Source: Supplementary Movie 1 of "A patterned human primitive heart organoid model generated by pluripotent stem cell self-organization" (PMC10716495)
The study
The authors grow heart organoids from human pluripotent stem cells (the iPSC-L1 line unless stated otherwise). Embryoid bodies are steered towards the cardiac lineage by timed Wnt pathway modulation in days 0 to 7, then kept in RPMI/B27 medium until day 20. From day 20 to day 30 the authors compare four culture media: a control and three media with added metabolic or hormonal factors.

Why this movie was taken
It is part of the basic description of live organoids at day 30, with one movie per medium. This one shows a representative control organoid, kept in plain RPMI/B27 throughout, with no drug. It is label-free brightfield at 10X magnification, in a single panel. There is no fluorescent marker; the thick organoid appears dark against a bright background. Scale bar 200 µm. The time between frames and the total duration are not stated, and no clock is printed.

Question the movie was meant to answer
What does a live day 30 control organoid look like, and does its outline or any part of it change during the recording, and if so where and in what manner?

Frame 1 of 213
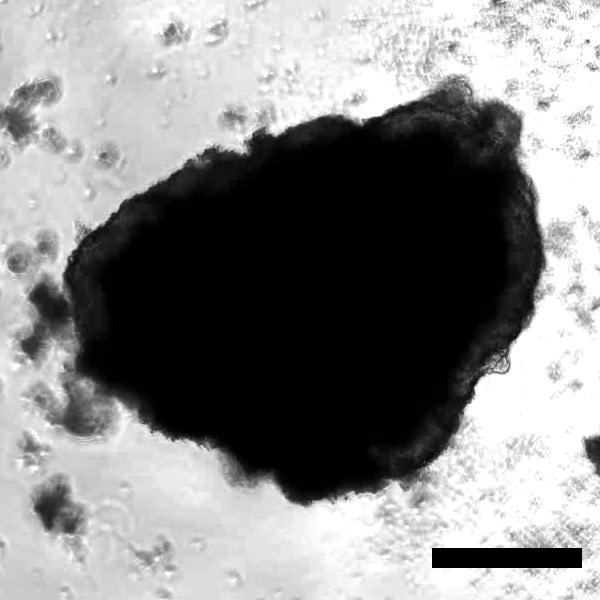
This is a day 30 human heart organoid, a compact three-dimensional tissue about 0.7 mm long and 0.5 mm wide, in which timed Wnt activation and inhibition should have turned pluripotent cells into mesoderm and then heart lineages. In comparable organoids, cardiomyocytes are the largest population and share the tissue with epicardial, endocardial, stromal and a few endothelial cells (PMC8390749), although brightfield cannot tell them apart here. Such cardiomyocytes usually beat on their own: pacemaker-like cells depolarise, gap junctions spread the action potential, calcium enters and triggers release from the sarcoplasmic reticulum, and sarcomeres shorten against their neighbours and matrix. Contraction would therefore appear as a rapid, repeated deformation of the outline that relaxes back, whereas drift would carry the whole body without deforming it.

The tissue is so thick and dense that its core passes almost no light, so only the outline and the thinner rim can report movement. That rim is uneven: two translucent lobes bulge from one end, and a small, clear, thin-walled blister sits further along the same flank, perhaps a fluid-filled epithelial vesicle. Loose clumps and granules around the organoid are probably shed or dead cells, common in long culture. One still cannot show whether the tissue is contracted, relaxed or quiescent, so this outline serves as the reference.

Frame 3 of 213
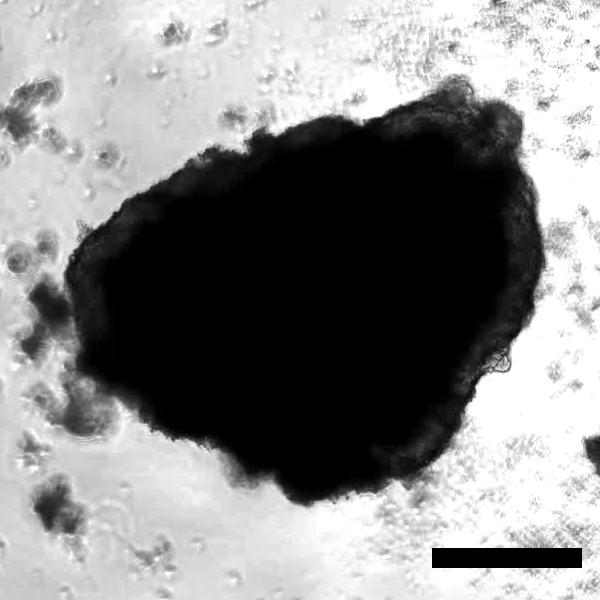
The organoid has just begun to deform, and it does so unevenly. It held still into the previous frame; now the shoulder beside the far tip moves about 2.5 µm inward and along the body, and the flank beyond the blister slides 2–3 µm, both toward the lobed end. The blister and the lobes follow by about 2 µm, while the rim between them has moved less than 1 µm. The loose clumps in the medium stay in place, so neither the stage nor the medium has moved.

Different parts of one tissue starting together after a pause, by different amounts, look more like muscle pulling than like a rigid body drifting. Cardiomyocytes inside the opaque core are probably starting to shorten, drawing the far shoulder in and tilting or pushing the rest toward the lobes, though a knock to a loosely held organoid could also start suddenly. Contraction should complete its course and then relax back to the starting outline; that has not yet been seen, so beating is not shown.

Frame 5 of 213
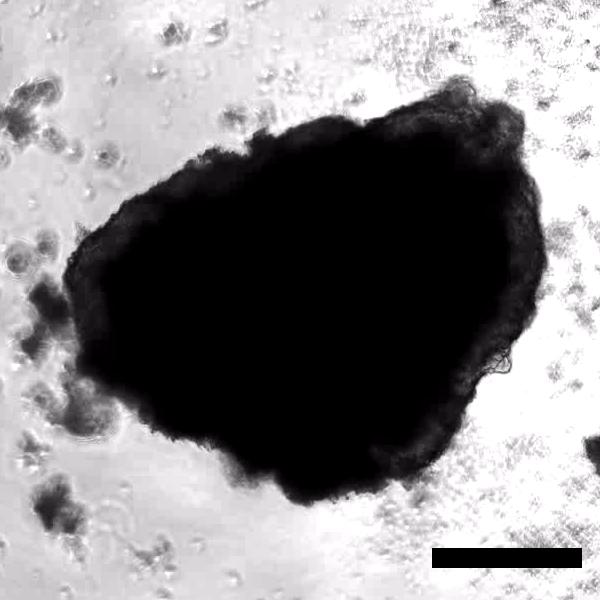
The organoid has lengthened, and the speed of the change suggests the active part of a contraction. The lobes and adjoining rim have gone a further 3 µm outward, to about 5 µm and 3.5 µm beyond their starting outline, nearly all of it within one frame. The far shoulder, which had been drawn in, has swung back the other way by about 4 µm, and the far tip by 1–2 µm. The blister and the flank beyond it reached their furthest point one frame earlier and are already returning, so the regions do not move in step. The surrounding clumps stay still.

Opposite movement at the two ends is a deformation, which passive drift cannot produce. The outline was quiet before this sudden stroke, so cardiomyocytes are probably shortening now: fibres running across the organoid or through its depth would squeeze nearly incompressible tissue out toward the lobes. Recoil after an earlier contraction is less likely, because nothing was moving just before. The lobed end has not yet come back, so a beat remains unproven.

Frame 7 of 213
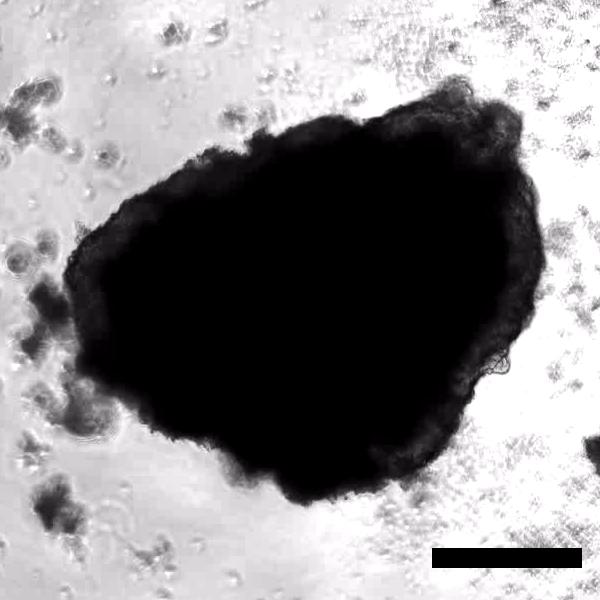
The organoid is relaxing: its lobed end draws back toward the body, which makes a beat much more likely than one-way drift. The lobes retreat by roughly 3–4 µm in successive smaller steps and stand about 1 µm short of their starting place. The adjoining rim follows, the blister has already returned, and the far shoulder is settling, while the debris stays still.

The outward stroke was mostly complete within one frame and the return is spread over several, slowing as it nears the starting outline. That is the usual shape of a cardiac twitch, in which sarcomeres shorten quickly and lengthen more slowly as calcium is pumped back into the sarcoplasmic reticulum, cross-bridges detach and stretched matrix recoils. The reverse, a slow active pull inward, is possible but fits less well. The lobes are perhaps carried passively by muscle deeper in the body. One out-and-back movement suggests a beat, but repetition is needed to show a rhythm.

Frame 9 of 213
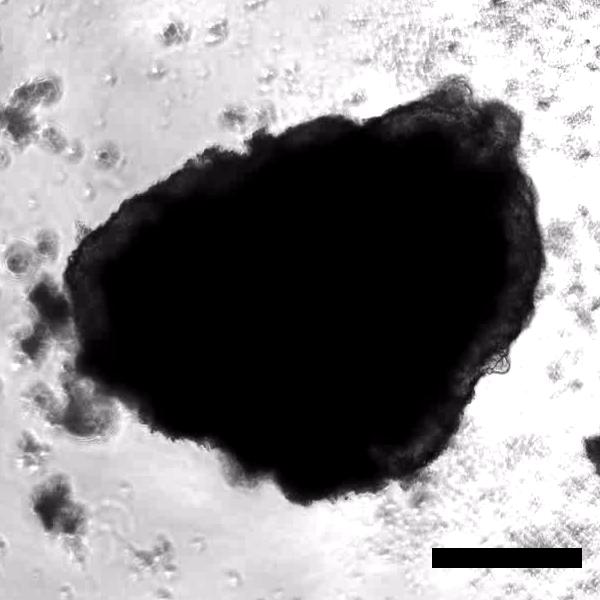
The organoid has finished relaxing and now rests in the outline it had at the start. The lobes give up their last micrometre and then stop, and the adjoining rim, the far shoulder and the opposite tip lie within about half a micrometre of where they began. The small blister also keeps its place and form.

The pause suggests that the stroke has ended and the tissue is in mechanical balance, probably with calcium low and most cross-bridges detached. Because this outline matches the still one seen before the movement began, it is more likely rest than a hold at peak contraction, which supports reading the outward push as the active stroke. Cardiac muscle usually spends longer relaxed than fully shortened, so a stay here followed by another outward excursion would strengthen that view.

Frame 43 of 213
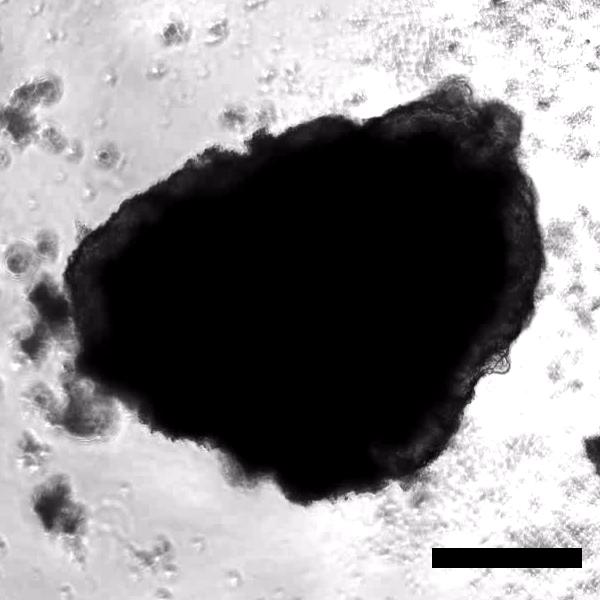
The organoid is beating: the lobed end has pushed out by about 5 µm and settled back four more times, once every eight or nine frames, and it is again at its resting outline. Drift or a single twitch would not recur like this, so cardiomyocytes in the tissue are probably firing rhythmically. Stem-cell-derived cardiomyocytes often pace themselves, because pacemaker current and spontaneous calcium release bring their weakly held resting potential to threshold.

The outward push takes only a frame or two, while the return is spread over three or four and is followed by a few still frames. Cardiac muscle generally shortens faster than it relaxes, so the outward push is probably the active stroke, with fibres shortening in another direction squeezing this nearly incompressible tissue outward; the slower return would be calcium clearance and elastic recoil.

Each beat repeats the same order: the far shoulder draws in by about 2 µm first, and the lobed end reaches its limit one or two frames later. Between beats, the lobes, rim and far end match the frame 9 outline, so there is no net remodelling. Without a timescale, a beat rate cannot be given.

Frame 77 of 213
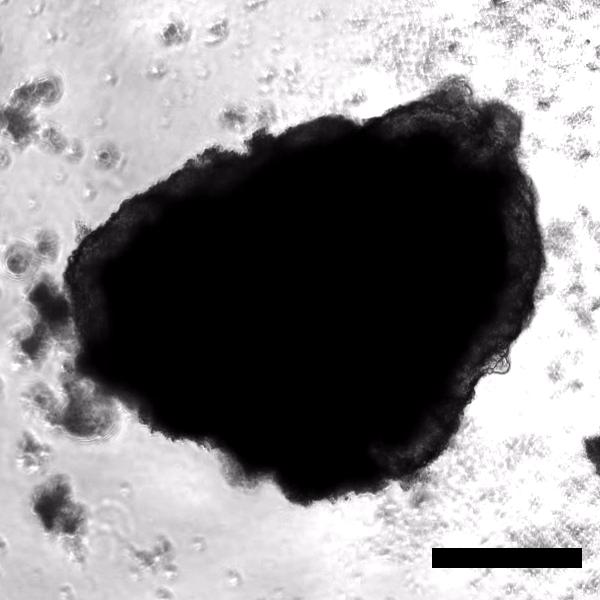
The organoid keeps beating with no lasting change, which suggests its cardiomyocytes still cycle calcium and restore membrane potential between beats. Four more beats carry the lobes outward by about 5 µm and the neighbouring rim by nearly 4 µm, each returning to the frame 43 outline. They again come every eight or nine frames, so one pacemaker region probably sets a regular rhythm; the rate in real time remains unknown.

In the latest beat the lobes go out within about two frames, lose half of that movement about two frames later and then ease back over several more. This keeps the fast-push, slow-return asymmetry, and still favours the outward push as contraction.

Movement is not confined to the lobed end. The flank beyond the blister also shifts by 4 µm, the blister by 3 µm, and the far shoulder draws in by 2 µm at the start of each beat; only the very tip stays within about 1 µm. Stiffer matrix or contact with the dish could hold the tip, and the opaque core hides where contraction starts. The blister and lobes keep their form, so there is no sign of growth or damage.

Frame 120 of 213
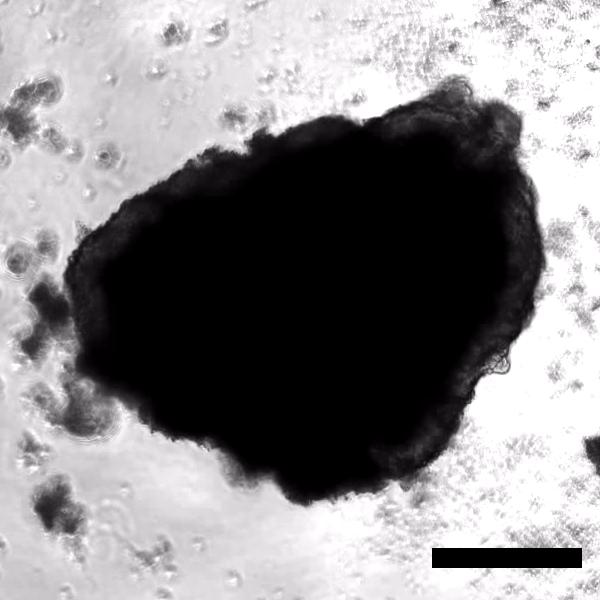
The organoid is still beating at the same pace and size, so its pacemaking, calcium cycling and energy supply appear steady over this interval. Five beats, eight or nine frames apart, carry the lobes outward by about 5 µm and the neighbouring rim by about 4 µm and back. The outline between beats, the lobes and the blister all match the earlier state within about a micrometre, with no sign of growth, tearing or lasting shortening.

In the latest beat, the outward movement comes within about two frames and the return takes four or five, with the last part very slow. That again favours the outward push as the active stroke. The notch behind the lobes moves the same way by about half as much, so the lobes are probably carried by muscle deeper in the body, although its fibres remain hidden in the opaque core.

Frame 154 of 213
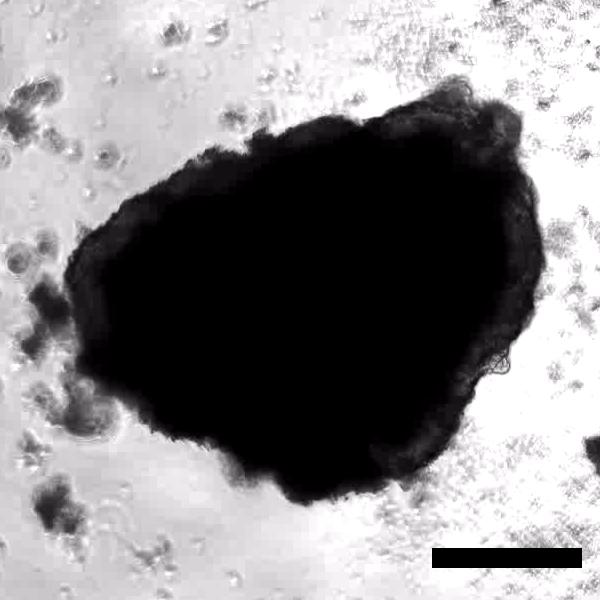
The organoid is still beating with the same reach and pace, so its cardiomyocytes continue to fire and recover after each beat without visible fatigue. In four more beats, eight or nine frames apart, the lobes move outward by about 5 µm and the adjoining rim by about 4 µm and return, and the notch behind the lobes travels with them. The outline, lobes and blister match frame 120 within about a micrometre, while the slightly darker, smoother rim is compression rather than tissue change.

The latest beat goes out in about two frames and takes four or five to come back, as before, which is the time course expected if the outward push is contraction and the return is relaxation.

Each beat costs ATP for cross-bridges and calcium pumping. In other work, immature stem-cell-derived cardiomyocytes rely heavily on glycolysis (PMC6769886), and standard RPMI supplies ample glucose (11.1 mM; PMC13247417), which probably suffices here, although brightfield cannot show metabolism.

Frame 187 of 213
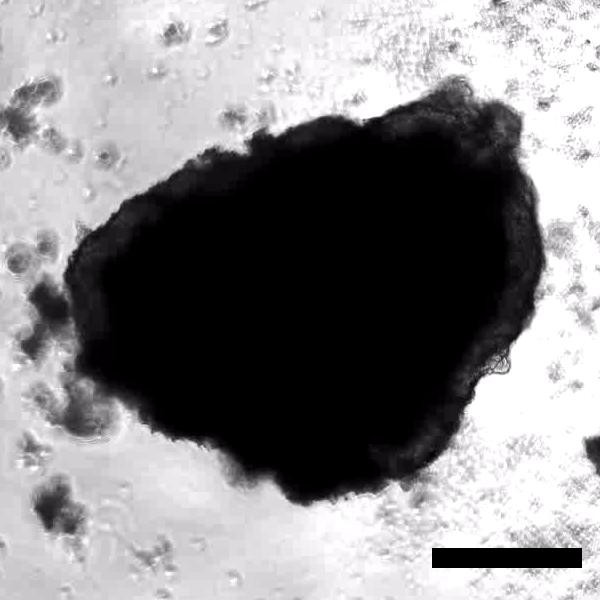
The organoid is still beating and has reached the same resting outline, so its cardiomyocytes continue to excite, contract and recover without visible change in the tissue. In four further beats the lobes move outward by about 5 µm and the adjoining rim by nearly 4 µm and come back, while the very tip at the far end moves by less than 1 µm. The outward movement again takes about two frames and the return about twice as long, consistent with contraction followed by slower relaxation.

The same regions move in the same order each time: the far shoulder draws in first, then the flank beyond the blister shifts, and the lobed end reaches its limit last. The hidden muscle and the passive tissue around it therefore probably keep a fixed arrangement. This repeated outline movement shows stable mechanics, but it cannot map conduction or locate the pacemaker. The blister moves by about 3 µm with each beat and returns with its size and form unchanged, so I see no swelling or collapse.

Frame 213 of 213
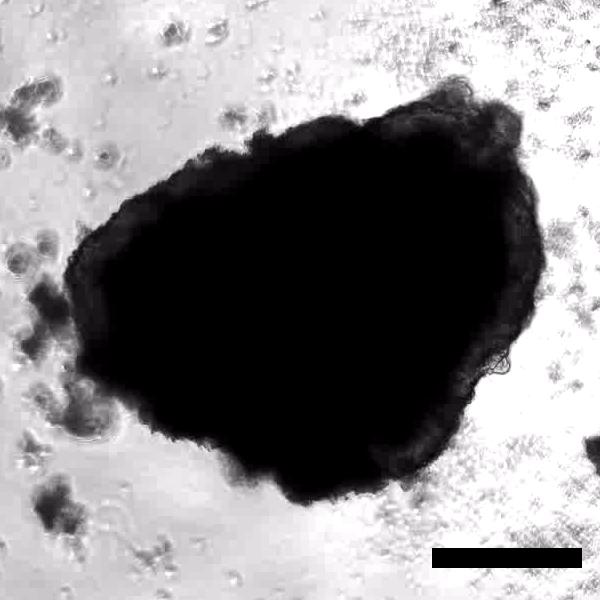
The organoid ends the recording still beating, so its cardiomyocytes remain excitable and coupled well enough to move the tissue together. In the last three beats the lobes again shift outward by about 5 µm and the neighbouring rim by nearly 4 µm, then settle back to the frame 187 outline, while the surrounding debris stays put. The outward push is mostly complete within two frames and the return takes four or five, which favours outward movement as the active stroke; the final frame shows the tissue almost at rest.

Across the movie, this control tissue makes small, reversible deformations with no lasting change in its lobes or blister. They are largest at the lobed end and the flank beyond the blister and smallest at the far tip, but most of the outline takes part. Small rim movement does not mean weak muscle, because contraction inside the opaque core or along the viewing axis would be hidden.

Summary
This day 30 control heart organoid beats throughout the recording. Its cardiomyocytes probably pace themselves: in other work, spontaneous depolarisation spreads through gap junctions, calcium enters and triggers further release, sarcomeres shorten, and calcium clearance lets the tissue recoil. Here only the mechanical result is visible.

The organoid makes 25 beats in 213 frames, one every 8–9 frames, with none missed. In each, the shoulder beside the far tip draws in by about 2 µm, the flank beyond the blister shifts by about 4 µm, and the lobes push outward by about 5 µm, reaching their limit one or two frames after the shoulder. The push takes one or two frames, the return is slower, and the tissue then rests before the next beat. This favours the outward push as contraction and the drawn-back outline as rest, although the fibres are hidden. The lobed end loses no amplitude, and the resting outline stays within about a micrometre from start to end. Real times and a beat rate cannot be given.

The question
The movie answers the question clearly for the outline, and only partly for the organoid as a whole. A live control organoid is a dense, irregular tissue about 0.7 mm long and 0.5 mm wide, with a thin rim, two translucent lobes and a small blister. Its outline changes rhythmically and reversibly. The lobes move most (about 5 µm), then the flank beyond the blister and the rim beside the lobes (about 4 µm), the blister (about 3 µm) and the far shoulder (about 2 µm in, then back past its resting place); the very tip moves by 1 µm or so. The two ends do not move in step, so this is deformation together with a small shift toward the lobed end, and the projected area grows by about 0.4% at the peak. Stationary debris rules out stage movement. The opaque core hides the muscle, so contraction strength, conduction and cell identity remain unknown, and one organoid cannot represent the medium.

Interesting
First, the rhythm is very regular. The intervals of eight and nine frames are what sampling a steady period near 8.5 frames would give, consistent with one dominant pacemaker region. I am confident of the regularity, but not of the pacemaker. Another control organoid, in a companion calcium movie, also shows evenly spaced transients with a fast rise and a slower decay. Fast voltage or calcium imaging of this organoid could map initiation and measure variability.

Second, movement appears in a fixed order, from the far shoulder to the lobed end, over about a sixth of the cycle. The order is clear; its cause is a guess. In sheets of human stem-cell-derived cardiomyocytes excitation travels at about 0.2 m/s (PMC7511828), which would cross this tissue in a few milliseconds. Unless the organoid conducts much more slowly, the lag probably reflects mechanics, with early-shortening tissue swinging the rest along, rather than the electrical wave itself. Mapping calcium and outline together, then staining for cardiac troponin T and connexin 43, would separate these.

Third, the thin-walled blister keeps its size and form while it rides on the beating flank. It could be a fluid-filled epithelial vesicle, perhaps epicardial or a non-cardiac by-product, a few swollen cells, with the fine lines across it as their borders, or detached matrix. My confidence is low. Sectioning with WT1, E-cadherin and laminin staining, plus dye exclusion, would test this.

